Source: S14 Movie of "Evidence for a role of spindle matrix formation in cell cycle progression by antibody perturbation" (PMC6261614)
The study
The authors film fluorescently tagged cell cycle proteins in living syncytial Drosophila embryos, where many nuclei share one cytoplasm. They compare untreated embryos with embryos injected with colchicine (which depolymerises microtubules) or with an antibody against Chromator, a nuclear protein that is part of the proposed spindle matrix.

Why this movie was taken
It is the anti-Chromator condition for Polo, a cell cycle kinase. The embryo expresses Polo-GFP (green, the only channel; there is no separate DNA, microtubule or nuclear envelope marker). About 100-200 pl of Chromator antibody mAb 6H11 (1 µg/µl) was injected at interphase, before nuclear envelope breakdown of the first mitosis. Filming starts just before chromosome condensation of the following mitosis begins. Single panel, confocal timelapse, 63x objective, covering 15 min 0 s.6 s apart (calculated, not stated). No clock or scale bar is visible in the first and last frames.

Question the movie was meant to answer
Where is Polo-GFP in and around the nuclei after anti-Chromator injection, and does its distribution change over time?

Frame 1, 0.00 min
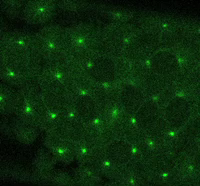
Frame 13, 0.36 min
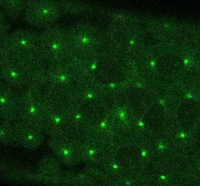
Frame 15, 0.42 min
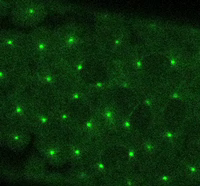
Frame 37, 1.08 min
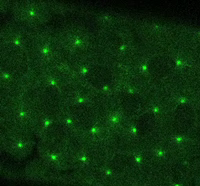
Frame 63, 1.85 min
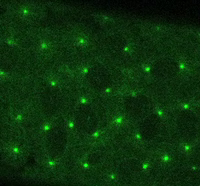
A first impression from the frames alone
Centrosomes look ready for mitosis while nuclei keep Polo out for 15 min. Seen: centrosomes are compact, rich in Polo-GFP and already separated across nuclei at the start, yet well-focused nuclei stay darker than the cytoplasm to the end. No set of kinetochore dots and no spindle or midzone pool appears. Known: Polo is normally imported before the envelope opens, and the companion untreated movie shows nuclear filling within about two minutes. Inference: the centrosome branch and the nuclear-import branch of mitotic entry may be uncoupled, as if the embryo were held after centrosome separation but before Polo import. Chromator disturbance, a DNA checkpoint or injection damage could each cause this.

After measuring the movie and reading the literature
Nuclei exclude Polo while centrosomes stay separated
In one anti-Chromator fly embryo no nucleus was seen to fill with the Polo kinase in 15 minutes, as the authors report, and its separated, Polo-bright centrosomes are not a sign of readiness for mitosis, because a normal embryo already has them over three minutes before Polo enters its nuclei.

In a normal syncytial embryo Polo floods the nucleus shortly before the envelope opens. The first reader saw that after anti-Chromator injection nuclei stay dark for 15 min beside separated, Polo-rich centrosomes.

What cannot be tested comes first. The paper has no control-antibody Polo movie, S14 has one plane and no DNA or envelope marker, and no checkpoint mutant was filmed. Cause stays open.

The observation holds for this one embryo. About 8-10 dark nuclei per frame give 399 repeated measurements with a nuclear/cytoplasmic ratio of 0.65, from 0.672 in the first quarter to 0.646 in the last. That segmentation selects dark objects, so the better test is a bright detector: it finds 31 filled nuclei in the untreated and 31 in the colchicine movie. In S14 it fires on 8-20 objects per frame that are as bright but far too small, 80-96 px, to be nuclei, in 6 of 6 frames. I found no matched untreated interphase ratio, because nuclei in S12 and S13 are poorly resolved before filling. The kinetochore comparison used a looser threshold in the control and is weak.

The interpretation is half right. "Held after centrosome separation, before Polo import" fits. "Ready for mitosis", and so uncoupled branches, is not supported. In S12 neighbouring centrosomes are already 15.6 px apart and bright about 3.3 min before filling; in S13 19.1 px at the start. Against this, S12 spacing still grows about 15% by filling. Published work has centrosomal Polo rising from S-phase start.

The likeliest cause, by inference, is an arrest at or upstream of Polo activation, which exposes its import signal. Cyclin B in nuclei speaks against general import failure (by eye; caption). A replication checkpoint fits less well, since chromosomes condense here and not under aphidicolin. The authors favour loss of the spindle matrix; the movie cannot separate that from a consequence of arrest. Injection damage is not excluded: centrosomes in view fall from 31 to 20 and unexplained rods appear.

The source paper reports the finding in its abstract, text, Fig 7C,E and S3 Fig. S2 Fig even draws interphase nuclei with two Polo-positive centrosomes.

One weak lead remains. Cyclin RNAi, to which the authors compare the arrest, lets centrosomes duplicate; S14 shows no close pairs at 13 of 13 time points, while S12 does after mitosis. One nucleus appears to carry three centrosomes, which speaks against it. The primary cyclin RNAi paper could not be opened.

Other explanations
Probabilities are judgements and overlap; none of these was tested for Polo. 1. Authors' model, the spindle matrix is needed to localise Polo: for, Chromator and Megator fail to relocalise (text); against, this may be a consequence of an earlier arrest; about 0.3 as direct cause. 2. DNA checkpoint: for, aphidicolin holds embryos interphase-like for over 30 min with intact envelope (PMC4331435); against, chromosomes condense in S8 (by eye) and do not under aphidicolin; about 0.15. 3. Injection or antibody damage: for, centrosome number in view falls and rods appear; against, a GST-antibody embryo divides twice (text; Megator-YFP, S3 not opened); about 0.15. 4. General import failure: against, Cyclin B-GFP rises in nuclei (a check by eye; Fig 5F caption, a check, figure not opened); about 0.05. 5. Focus or segmentation hiding filled nuclei: for, one plane and a dark-only segmentation; against, nucleus-sized bright objects are not found and sharp dark nuclei recur across focus changes; about 0.05.

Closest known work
Nearest is the source itself, PMC6261614 (opened): same movie, same finding; nothing is left as new in the main observation. PMC5700101 (opened passages): Polo enters nuclei before envelope breakdown, and T182A or NLS7A Polo fails to; there Polo is mutated, here Chromator is targeted. PMC7608951 (opened passages): cyclin RNAi arrests nuclei while centrosomes go on to about eight per nucleus; with Fruhstart they stay at two; no Polo or Chromator. PMC4331435 (opened passages): aphidicolin interphase arrest. PMC10898259 (opened passages): centrosomal Polo rises in S phase. PMC2698964, McCleland and O'Farrell 2008 on uncoupled nuclear and centrosome cycles: requested, not available, known only from citations.

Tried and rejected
The simple bright/dark blob detector on S12 and S13 mixed centrosomes and gaps with nuclei and was replaced. S14 'bright' objects match filled nuclei in ratio but not in size. A rim that would contradict the paper: at most 1.04 of far cytoplasm, not claimed. The 4 MAD and 2 MAD foci counts are not matched, so no quantitative kinetochore claim. Centrosome brightness (141-220) varies without a trend I can separate from focus. S12 pair distances from frame 139 (10.8-11.7 px) are contaminated by kinetochores and puncta and not used. Single intranuclear dots and fibrous rods: unidentified.

